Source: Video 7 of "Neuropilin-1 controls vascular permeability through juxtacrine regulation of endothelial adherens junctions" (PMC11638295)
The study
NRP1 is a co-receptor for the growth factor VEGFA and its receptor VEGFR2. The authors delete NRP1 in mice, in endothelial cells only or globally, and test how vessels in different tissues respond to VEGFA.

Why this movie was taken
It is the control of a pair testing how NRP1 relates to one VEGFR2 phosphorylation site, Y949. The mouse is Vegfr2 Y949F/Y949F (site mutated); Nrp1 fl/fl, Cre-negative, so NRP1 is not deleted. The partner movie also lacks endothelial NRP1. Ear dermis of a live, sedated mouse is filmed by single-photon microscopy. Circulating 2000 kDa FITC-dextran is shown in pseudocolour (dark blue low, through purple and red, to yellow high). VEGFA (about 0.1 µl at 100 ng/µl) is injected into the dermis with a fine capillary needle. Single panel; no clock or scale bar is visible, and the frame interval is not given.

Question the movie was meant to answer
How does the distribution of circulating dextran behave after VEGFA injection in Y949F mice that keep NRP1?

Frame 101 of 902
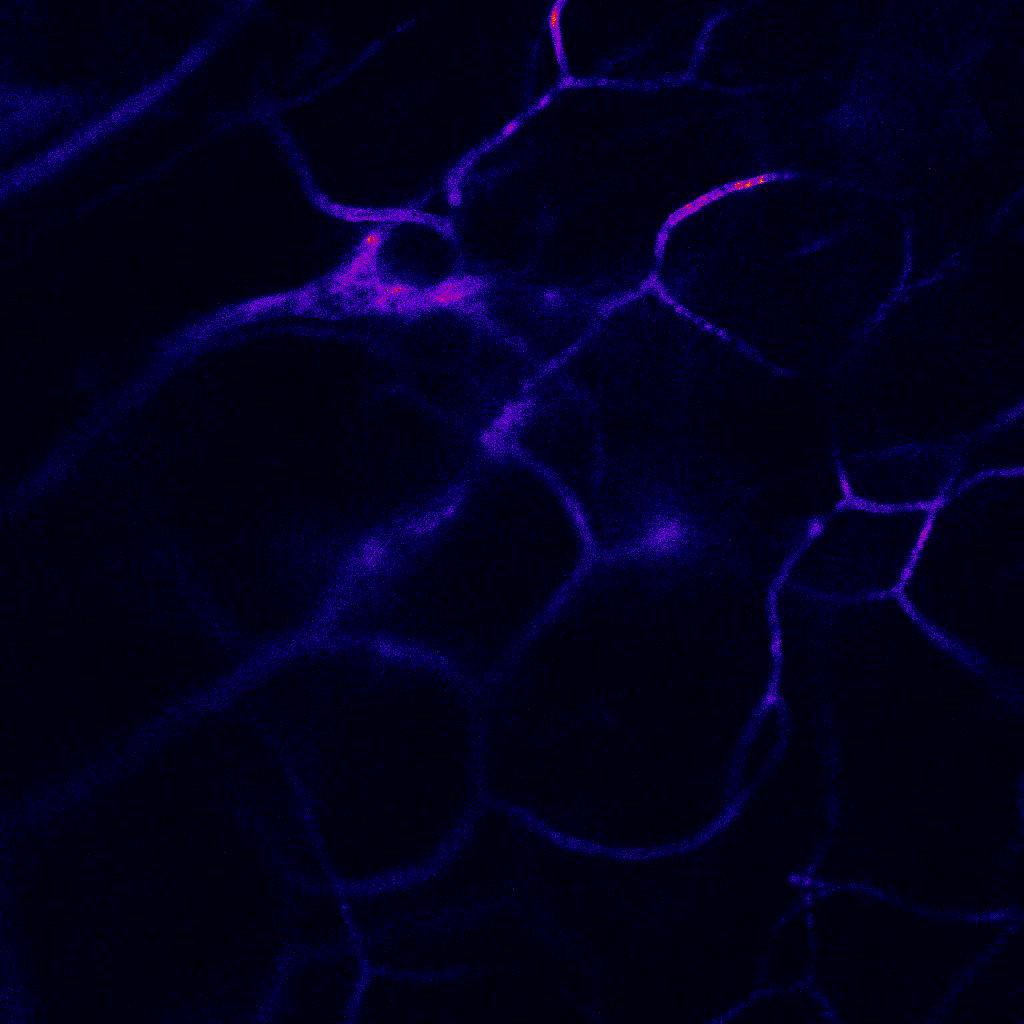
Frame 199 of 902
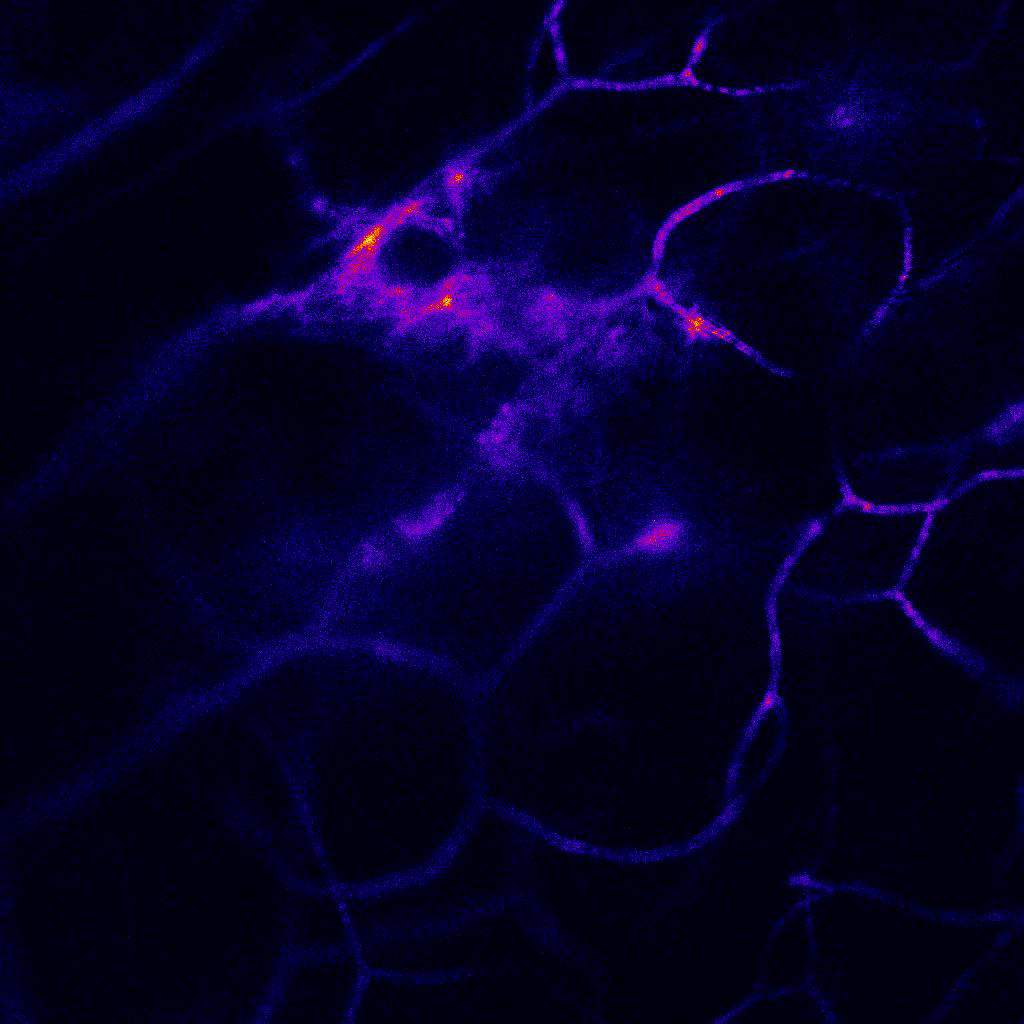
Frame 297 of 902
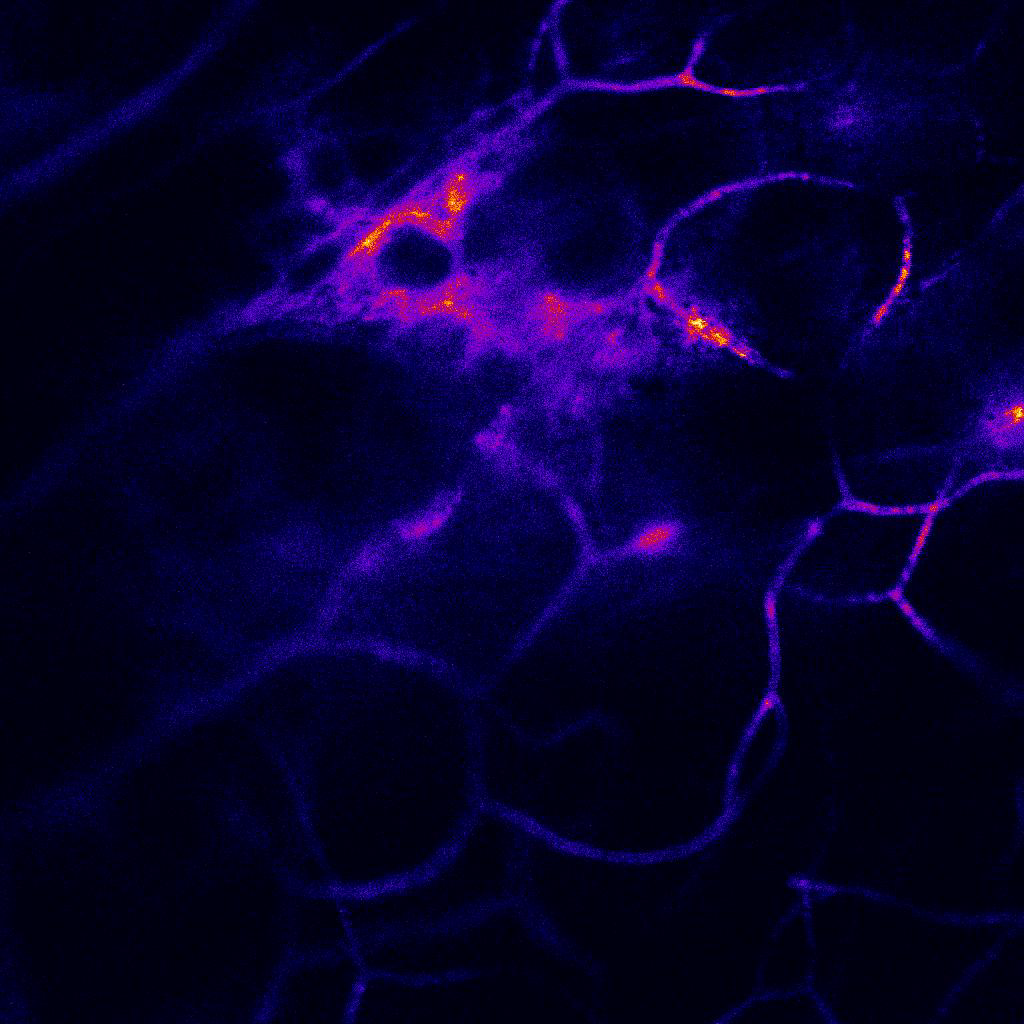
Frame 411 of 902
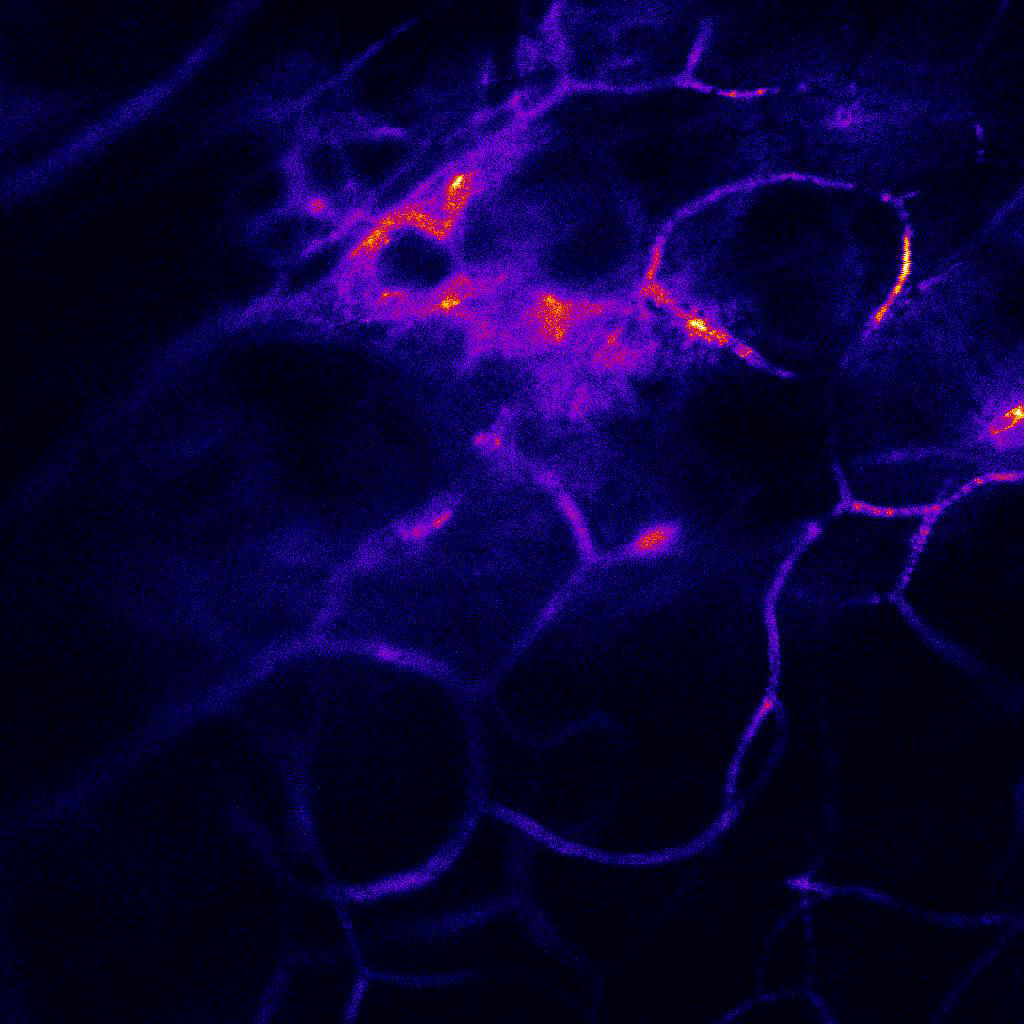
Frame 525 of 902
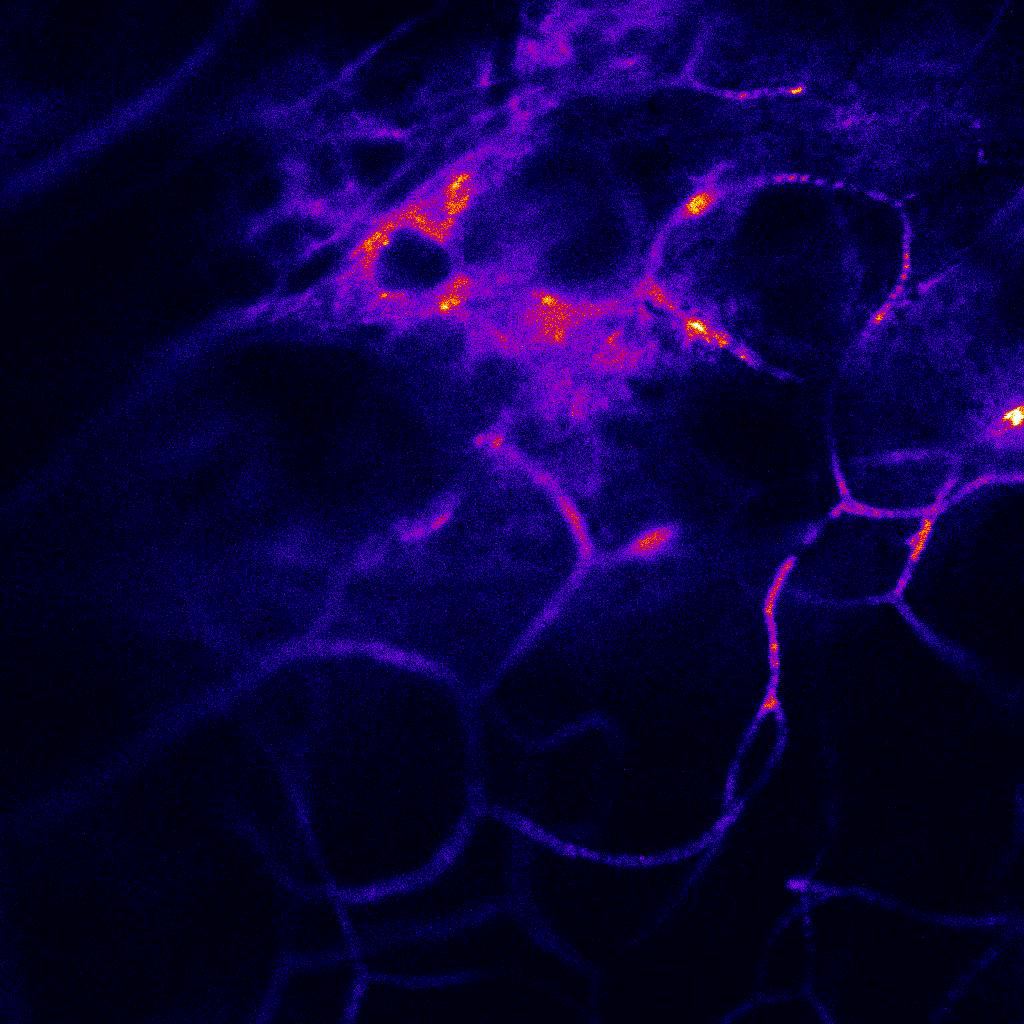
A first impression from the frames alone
Leak advances along one vessel path, away from the region darkened by the bolus. Seen: bright extravascular signal appears first at the junction and the side of the ring (about 101-155), then at the base of the stem (about 185-258), farther up (about 335-411), and last at the top (steepest about 460-500). Capillaries nearer the darkened centre mostly stay narrow and sharp. Inference: this ordered progression is more specific than scattered late sites. It could reflect VEGFA moving along a perivascular sheath, a signal passing between endothelial cells, or escaped dextran tracking up the sheath without new openings. These have different meanings for how far one dose acts.

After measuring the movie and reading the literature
Leak climbs in order, then a late patch
After a tiny VEGFA injection, leaked dye appears in order along one vessel branch in a mouse ear, but similar order is found along other vessels and in other movies, and a bright late patch at the top may be a separate source or pool; the cause of the order was not tested.

What could not be tested comes first. This movie has no tracer for VEGFA, no second dextran and no partner without VEGFA, so the cause of the pattern is open. One test also went against a simple outward wave: far from the earliest leaks, distance no longer predicts timing.

The order the first reader saw is real, for one stem in one movie. After VEGFA is injected in mouse ear skin, leaked dextran reaches half of its final rise at frame 215 by the ring and at 545 at the top, in rank order. Five of five parallel lines agree, with or without drift correction. By the paper's scale bar and a frame match by eye, that is about 150 um at roughly 0.5 um/s (inferred).

It is not unique. Of 150 overlapping vessel paths elsewhere in this movie, 21 are nearly as ordered and 15 of these also span at least 150 frames. Such slow ordered paths number 28, 25 and 4 of 150 in Videos 1, 3 and 8, and 0 in the shorter Video 2. Near the earliest leaks, filling is later with distance in five of five other movies.

The stem is, however, more strictly ordered than its surroundings. Off the stem, delay rises for about 72 px and then stays flat; in the stem it goes on rising. A uniformly spreading ligand does not explain that alone, and a tissue gap guiding dextran may contribute.

Nor is it one smooth wave. A point at the stem's base brightens around frame 189. All four patch points at the top end brighter than all four points in the gap below, by 1.3-fold to over 3-fold, and keep rising after the stem levels off. I infer a late local source or pool, with the caution that the gap may hold less fluid or lie out of focus. Some sites start out of order, including a capillary nearer the bolus at frame 423. Brightness of reference vessels changed slowly.

Several leak sources opened as VEGFA moves outward, plus local filling, is my best reading at about 55%. Dextran tracking alone gets 20%, an endothelial relay 10%.

The paper shows this movie at 0 and 200 s and counts leakage sites; the legends and figures opened do not report order along a vessel. The nearest paper opened, PMC6048163, reports point leaks with a lag near 2 min and limits analysis to 50-100 um to control for diffusion. What is left as new is a measured order beyond that range, in one movie. The authors' co-injected tracer channel could settle much of this.

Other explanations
(1) Escaped dextran tracking along a sheath or tissue gap, no new openings: about 20% for the whole path, more for the lower stem. For: smooth filling, fairly sharp edges, and stronger order in the stem than off it. Against: all 4 patch points end brighter than all 4 gap points, which passive downhill spread does not predict unless the gap holds less fluid or lies out of focus. Untested.
(2) Endothelial relay along this vessel: about 10%. For: strict order, and order stronger than off the stem. Against: three of four patch points start nearly together, out-of-order sites, and similar ordered paths elsewhere. Not excluded.
(3) Top patch fed from above the field or another depth: about 10%. For: it touches the frame edge and is brightest there. Against, for the edge only: half-rise gets later towards the edge (469, 497, 545).
(4) Focus or drift as sole cause: about 5%. Focal changes at frames 65-73 and 95-103 precede the window; order is the same without drift correction. Against dismissing it: two of four reference positions brightened about 2.5-3-fold (12 to 31; 4.9 to 14) and two about 1.5-fold, so slow focus or plasma-signal change may alter amplitudes.

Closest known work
Nearest: PMC6048163 (Honkura 2018; opened, passages). Same assay: VEGFA leakage from distinct points on capillaries and venules, starting at about 2 min and lasting about 6-12 min. Lag was reproducible within 100 um of injection, and only sites at 50-100 um were recorded, to control for diffusion of injected substances. Left as new: a measured onset order along one vessel path and beyond 100 um (about 200-285 um), one movie, mechanism untested.
PMC10575733 (opened, passages): same assay in Y1173F and eNOS mutants, site counts; no spatial order in passages read.
PMC4814575 (opened, passages): Y949F vessels resist VEGFA leakage; nothing on spread along a dermal vessel in passages read.
PMC12243451, PMC13738708 (abstract openings only): endothelial calcium waves; precedent for a relay, not VEGFA leakage.

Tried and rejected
Duplicate frames: none. Saturation: negligible. Drift as cause: order same without correction. Threshold as cause: half-rise and three thresholds agree in rank. My first reading that the stem has the same pace as elsewhere was too strong: bins differ both ways and only the near range agrees. My 'two to three times brighter' for the patch was too strong: the range is 1.3-fold to over 3-fold. Distance order as a property of the whole field: rejected beyond about 96 px. A check failed; the perpendicular profiles in a check were incomplete and not used.

